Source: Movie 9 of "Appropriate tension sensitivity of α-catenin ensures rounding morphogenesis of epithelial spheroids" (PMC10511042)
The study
The authors put α-catenin variants into R2/7 cells, an α-catenin-deficient subclone of the human colorectal cancer line DLD-1, and follow the shape of cell masses in suspension culture. α-Catenin links cadherin to actin at adherens junctions and binds vinculin under tension.

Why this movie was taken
It tests the role of membrane internalization. All cells are in 80 µM Dynasore, a dynamin inhibitor; there is no untreated panel. Three labelled panels, left to right: WT (full-length α-catenin), L378P (hypersensitive to tension, binds vinculin strongly), L344P (cannot bind vinculin). Phase contrast, no fluorescent marker, seen from above. Dispersed cells were seeded in elongated, V-bottomed, non-adhesive microwells; the sloping walls are visible around each cell mass. Imaged for 48 h after seeding; 289 frames, so probably about 10 min apart (inferred). No clock is printed. Scale bar 200 µm.

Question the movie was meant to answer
With dynamin inhibited, how does the outline of each cell mass change over time, and does this differ between the three α-catenin variants?

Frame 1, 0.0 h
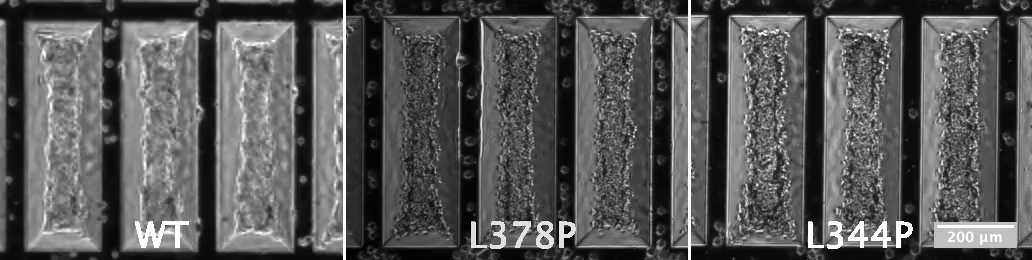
Each microwell holds several hundred or more colorectal cancer cells (probably) that cannot grip the walls and have settled into the V-shaped bottom, so their only lasting attachments will be to one another. Those attachments are E-cadherin junctions, which α-catenin couples to actomyosin. In other epithelia, pulling opens α-catenin, vinculin binds and the actin link strengthens, letting cortical contraction in single cells add up to tension across the tissue that rounds or shortens an aggregate. Here WT adjusts this link to load, L378P recruits vinculin too readily and L344P cannot recruit it. Dynasore is there to block dynamin-dependent endocytosis, which normally removes cadherin and surface membrane as contacts remodel and the free surface shrinks; it can also disturb actin and cholesterol, so effects may not be purely endocytic.

At the start, all three populations take their shape from the well: long strips, flared at the ends, with no sign yet of tissue-scale contraction. L378P and L344P cells are still individually rounded and refractile, giving grainy strips with ragged edges, so adhesion is probably slight. WT cells look less distinct inside a brighter, more continuous border, perhaps from earlier cohesion, but that panel is also softer in focus, so I would not yet credit the variant.

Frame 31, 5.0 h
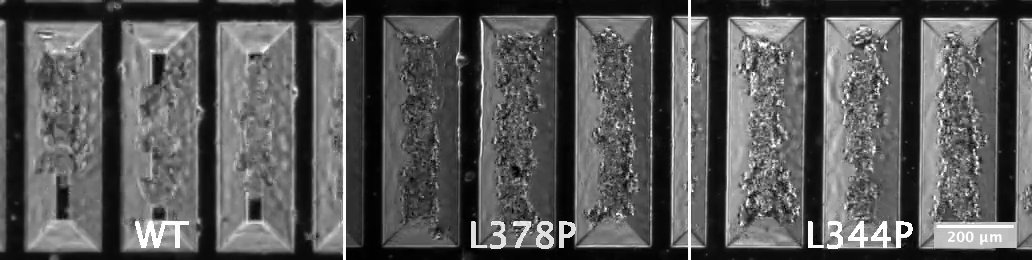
The WT cells are the first to behave as connected masses. Their strips turn lumpy over the first hours, then draw back from the ends of the wells. Bare floor shows at one end of two wells by about 4 h, and in all three by 5 h, at both ends in at least two. Cadherin contacts are probably gathering neighbours into clusters whose cortical tension pulls the strip inward. Local clumping alone could also clear the ends, because the WT outline stays irregular and has not become a smooth, rounded surface.

L378P and L344P cells still span nearly the full length of their wells. They gather into small clumps with notches and necks between them, most obviously in L344P, so some cells do adhere, but any pull stays local. L378P's ready vinculin binding has therefore not given it a head start. Dynasore has not prevented this early WT retraction. In the study's separate recordings without the drug, full-length cells have also left their well ends by 5 h, while L344P and L378P still span theirs, so this order of onset does not come from Dynasore.

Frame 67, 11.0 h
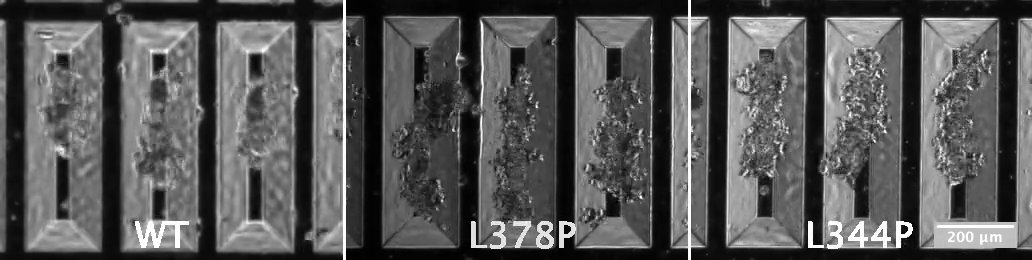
The mutant masses now move as connected bodies, so both variants form junctions that hold over long distances. L344P strips begin pulling off the well ends and bending at about 6–7 h. L378P follows more unevenly: two strips each clear one end by about 8 h, one of them leaving a clump of cells behind. The left strip spans its well until about 10 h, then folds one half out over the side wall, reaching the ridge by 11 h. Vinculin binding is therefore not essential for this cohesion, and ready binding still gives L378P no lead.

The mutant strips bend rather than close up smoothly. The middle L344P mass swings its lower half from one wall to the other, stretches back along the floor around 9 h, then lifts away again. Probably uneven cortical contraction bends a loosely joined chain that cannot anchor to the walls, though fluid drift could also swing it, and some apparent shortening is foreshortening.

Two WT masses shorten fairly steadily, from about 320–350 µm at 5 h to about 230 µm. The middle one does not: it stretches back almost to one well end at 8–9 h before drawing in again to about 300 µm. WT contraction is thus already reversible, and rough outlines show that surface smoothing lags behind it with Dynasore present.

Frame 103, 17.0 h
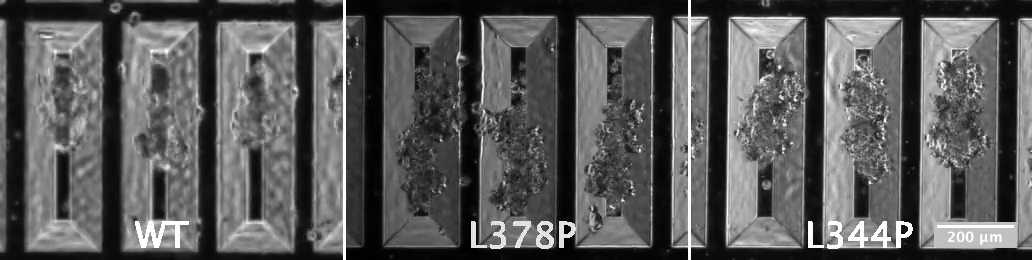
The L344P masses have changed from bending chains into thicker, shorter bodies. The middle one brings its displaced lower half back into line by about 13 h, then draws in from the end, leaving two broad lobes joined at a visible seam by 17 h. Contacts made by bending probably let lobes merge, so the clusters compact without vinculin binding, though their surfaces remain knobbly.

L378P cells cohere yet stay more extended. The left mass extends its folded arm across the ridge by about 11.5 h and first touches a side branch of its neighbour around 12.5 h. They part and meet again at 14–15 h; the bridge thins around 16 h and has parted by 17 h. That contact was probably weak, or opposing pulls outmatched it. Loose cells remain at the vacated well ends, so some never joined securely.

WT masses shorten only slightly and remain rough. The left one reaches its shortest, about 200 µm, at 12–13 h, roughly half the original strip. Untreated full-length cells, recorded separately, are already compact ovals by 17 h, so Dynasore probably halts rounding after the early retraction, perhaps by limiting cell rearrangement or surface removal.

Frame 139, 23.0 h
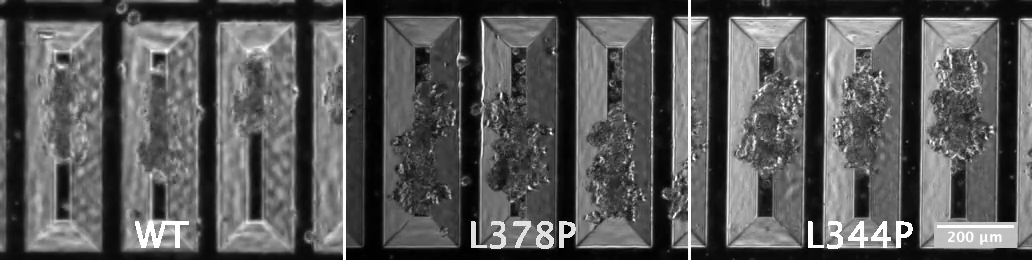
Across all three variants the masses now mostly rearrange rather than compact, so cohesion seems settled while whole-mass rounding stalls. WT has stopped shortening: the left and middle masses lengthen slightly along the floor and the third shifts toward one well end at nearly constant length. Any tension there is probably balanced by resistance to cell rearrangement or to shedding surface, which fits blocked endocytosis but does not prove it.

L378P changes shape most, and reversibly. The left mass withdraws the arm it had sent over the ridge, folds into a short body by 19–20 h, then partly stretches out again by 23 h. Such folding probably brings lobes together without fusing them firmly. Loose cells still lie at the vacated ends.

In L344P, the left mass goes from slanting to a compact oval, smooth along part of one edge but studded with rounded cells elsewhere. Local smoothing is thus possible without vinculin binding. Its neighbours stay lobed; the third has a clear waist, so merging is incomplete.

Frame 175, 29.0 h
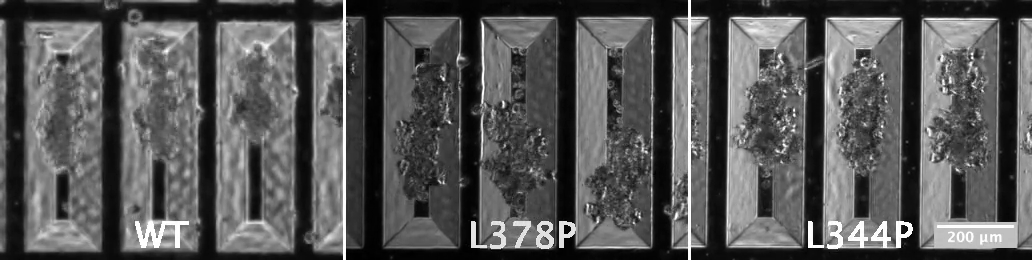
The masses still rearrange without net rounding, so cohesion and contraction remain uncoupled from a stable, compact shape. In WT, the middle mass travels along the floor, covering the end it had vacated by about 27 h while baring more floor behind. It ends no shorter, with a ragged, partly necked leading portion. Cells that cannot grip the wall probably shift by uneven contraction and rearrangement, perhaps helped by fluid drift. The other WT masses hold their length or extend slightly.

L378P masses still flex: the left one folds around 26 h, then extends again, while the third draws toward one well end and becomes shorter and broader. Loose cells stay behind it.

L344P outcomes diverge. The middle mass loses its two-lobed form and becomes a fairly even, elongated body, so lobes can merge without vinculin binding. The left mass partly undoes its earlier compaction by extending, while the third's waist deepens. By this age, untreated full-length and L344P masses recorded separately are compact and smooth-edged, whereas untreated L378P still lies along its well, lobed. Stalled rounding therefore probably reflects Dynasore in WT and L344P, but L378P fails without it.

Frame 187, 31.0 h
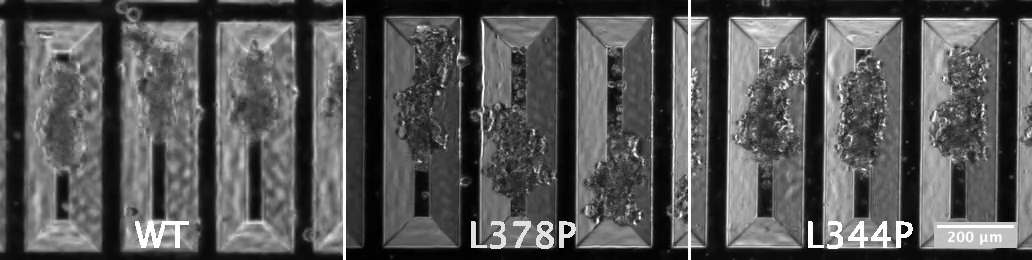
The cells stay cohesive enough to move as bodies, but they still do not settle into compact, rounded masses. In WT, the middle mass continues its drift: its leading portion narrows into an arm that bends over the end wall from about 30 h and reaches the ridge by 31 h, while the rear draws off more of the floor. Front and rear moving together suggests relocation of a connected mass, through uneven contraction or fluid drift, rather than tissue-wide shortening. Its two WT neighbours barely change.

The left L378P mass likewise travels almost intact to the opposite end of its well, mostly after 30 h, without becoming shorter. The third gathers slightly at its end, leaving loose cells behind.

In L344P, the left mass draws its upper cells into a slanting arm; a stiff, rod-like object, probably debris, is caught at its tip, so tugging on it may help shape this arm. The third's lobes move closer across a persistent notch. The middle mass holds its even shape, so its merger looks stable. Neither vinculin-binding extreme uniquely produces or prevents this reshaping under Dynasore.

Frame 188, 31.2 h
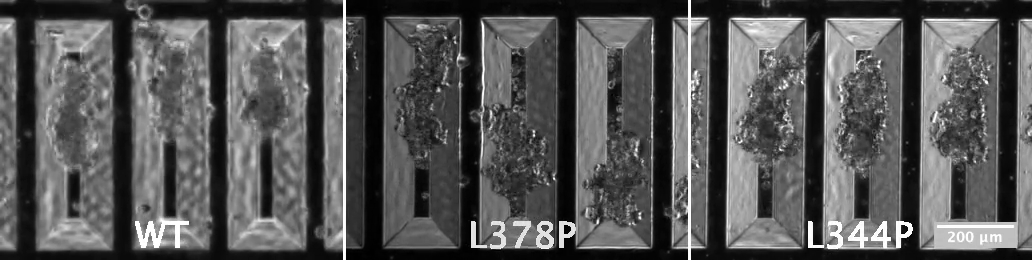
Over about ten minutes, the cell masses essentially hold their shapes. The WT masses appear displaced, but their wells move with them, so this is a shift of the field rather than migration. Measured against its own floor, the left WT mass keeps the same end position and rough border, and the middle one still reaches the ridge with its arm.

The L378P and L344P masses also keep their lobes, notches and loose cells, apart from slight edge changes in the third L378P mass that are too small to call a trend. Junctions are therefore holding each body together on this timescale. The larger bends and relocations seen earlier probably build up over longer periods, through slow neighbour rearrangement or occasional slips along the non-adhesive walls. An interval this short cannot separate the variants or reveal what Dynasore contributes.

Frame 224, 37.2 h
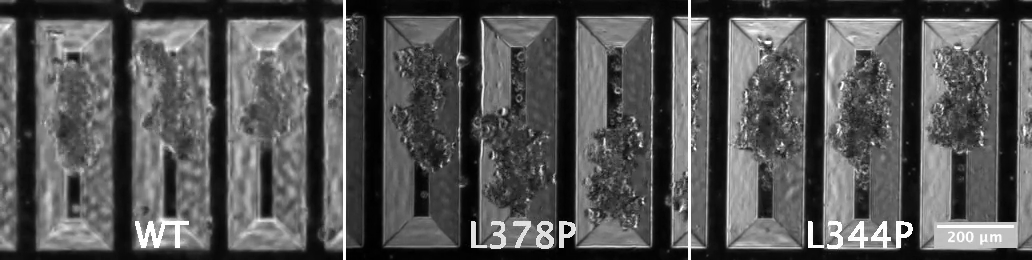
The cells are still remodelling connected bodies, but only L344P gains much compactness. Its left mass draws in the slanting arm by about 35 h and becomes a continuous, elongated oval, while the third's lobes close much of their waist, leaving a shallower notch. Its middle mass tilts and tapers but stays single. Cell rearrangement at lobe contacts probably drives this merging, which needs neither vinculin binding nor, apparently, fully active dynamin.

WT's middle mass reverses its drift: its arm pulls back from the ridge while its rear slides some 40 µm along the floor, ending longer and slanted across the well. The earlier relocation was therefore not a lasting commitment. Its left neighbour barely changes, and the third shortens slightly as a protruding cell cluster at its tip disappears.

L378P's left mass climbs the end wall until about 32 h, then slips back down it by 33 h, still covering that end of the floor and keeping a deep side notch; the third re-extends along its floor. Its cells cohere, yet their lobes still resist merging.

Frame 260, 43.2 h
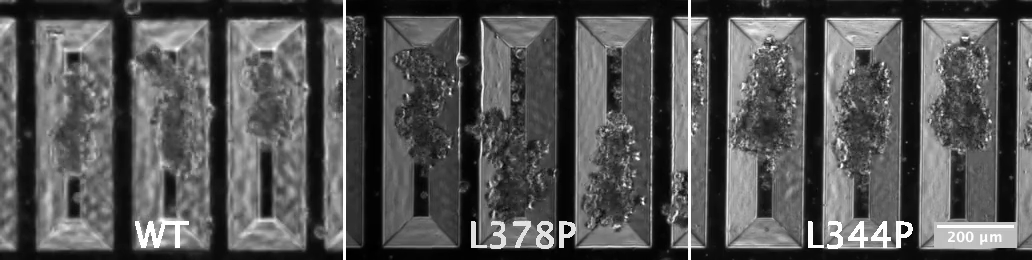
Lobe merging now appears in L378P as well, so strong vinculin binding slows or destabilises it at most. The third L378P mass fills in most of its side notches by about 42–43 h and becomes a straighter, more even body, though it stays long and grainy at its edge. Its cells probably rearranged to widen their contacts without shortening the whole mass. This qualifies my earlier view that L378P lobes resist merging; the left mass still supports it, keeping its side notch while its lower part shifts.

WT cells do not convert their early retraction into rounding. The middle mass swings its lower part back along the floor but keeps an arm bent toward the ridge, while the third develops a neck between two lobes from about 41 h.

L344P masses remain the most continuous. The left one broadens at one end into a pear shape, the middle slides along the floor nearly intact, and the third keeps only a shallow waist. All stay elongated, so merging and rounding remain separate under Dynasore.

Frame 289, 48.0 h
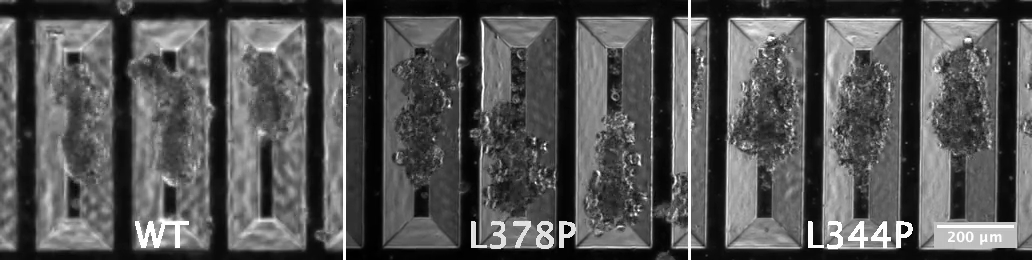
At the end of the movie, Dynasore-treated cells of every variant form cohesive masses, but none has rounded up. In WT, the left mass lengthens slightly along its floor while its leading end becomes smoother, so its cells can even out a surface locally without shortening the whole. The middle mass swings its arm off the ridge by 47 h and back by 48 h, again a reversible bend. The third shifts slightly toward its well end and narrows.

L378P's left mass straightens and elongates as a chain of lobes. Its third mass keeps the straighter outline it gained by 43 h, with a narrow upper part on a broader foot and single cells or small clumps protruding from its sides. Its partial merging has therefore lasted, without becoming a smooth surface. L344P's third mass fills its remaining waist, while the left keeps its pear shape.

Fusion is most complete without vinculin binding, in these few wells. Untreated full-length and L344P cells, recorded separately, are smooth ovals or balls by 48 h, which supports a need for membrane internalization in their rounding. Untreated L378P masses stay lobed anyway, so their failure here cannot be credited to Dynasore.

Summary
Colorectal cancer cells that cannot grip their wells hold to one another through cadherin junctions, which α-catenin couples to actomyosin. Contraction carried across these junctions should shorten and round a cell mass, while dynamin-dependent uptake may remove junctions and surplus surface membrane. At 0 h all variants filled their wells as strips. WT cells cohered first, clearing the well ends by about 5 h. L344P strips began bending and retracting at 6–7 h, and L378P followed unevenly from about 8 to 11 h. By 17 h all were connected, shortened masses with irregular outlines. Thereafter they bent, slid, and lengthened or shortened again without net rounding. The left WT mass shrank to about 200 µm at 12–13 h, then lengthened to about 290 µm by 40 h and stayed there. L378P stayed lobed, with one partial merging from 42–43 h. L344P lobes merged more fully, giving fairly continuous bodies by 48 h. Cohesion and early shortening thus persisted in Dynasore, but contraction did not produce stable, smooth, rounded masses.

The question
Largely answered when set beside the study's separate recordings without the drug. All three outlines change from long strips (0 h) to shorter, irregular masses (17 h), then fluctuate; none is round by 48 h. The variants differ modestly: WT retracts earliest but stays elongated, L378P remains most lobed, and L344P becomes most continuous (29, 37.2 and 48 h). Untreated full-length cells also leave the well ends by 5 h, but are compact ovals by 11–17 h and near-round by 48 h; untreated L344P masses are smooth ovals by 29 h. Dynasore therefore probably spares the onset of retraction and blocks later rounding in these two. L378P stays lobed and extended without the drug, so its failure is not attributable to Dynasore. Caution remains: about three wells per variant, separate experiments with different strip widths, drifting masses, a softer WT panel, and Dynasore's dynamin-independent effects on F-actin and cholesterol (PMC4396812). A second dynamin inhibitor, MiTMAB, also leaves WT elongated in another recording, though many nuclei there become small and bright, suggesting cell death.

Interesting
Shape changes reverse. WT and L378P masses fold, relocate and re-extend, so their tissue may contract without locking in neighbour rearrangements. The reversals are clear; the cause is uncertain, since fluid drift could contribute. WT cells in MiTMAB also shorten and then re-extend between about 7 and 12 h. Nuclear tracking in Dynasore, with and without myosin inhibition, would separate rearrangement from passive movement.

L344P lobes fuse most fully although this variant cannot bind vinculin. In the study's untreated pairing of two aggregates, L344P fuses within about 5 h and WT by about 9 h, while the L378P pair stays separate. Weaker actin anchorage may let contacts exchange neighbours more freely, whereas L378P junctions may be too stiff. The ranking is thus not peculiar to Dynasore, but each panel shows one pair. Repeating the pairing with dynamin inhibited, and with vinculin depleted in WT, would test this.

L378P masses leave many loose cells on the vacated floor, through to 48 h. Some cells may be poorly adhesive, dying or low in α-catenin. The loose cells are clear in several wells, but their identity is unknown. Some appear beside L344P, and untreated full-length and L344P masses leave them too, so they need neither the drug nor the mutation. Viability dyes and α-catenin staining of these cells would help.

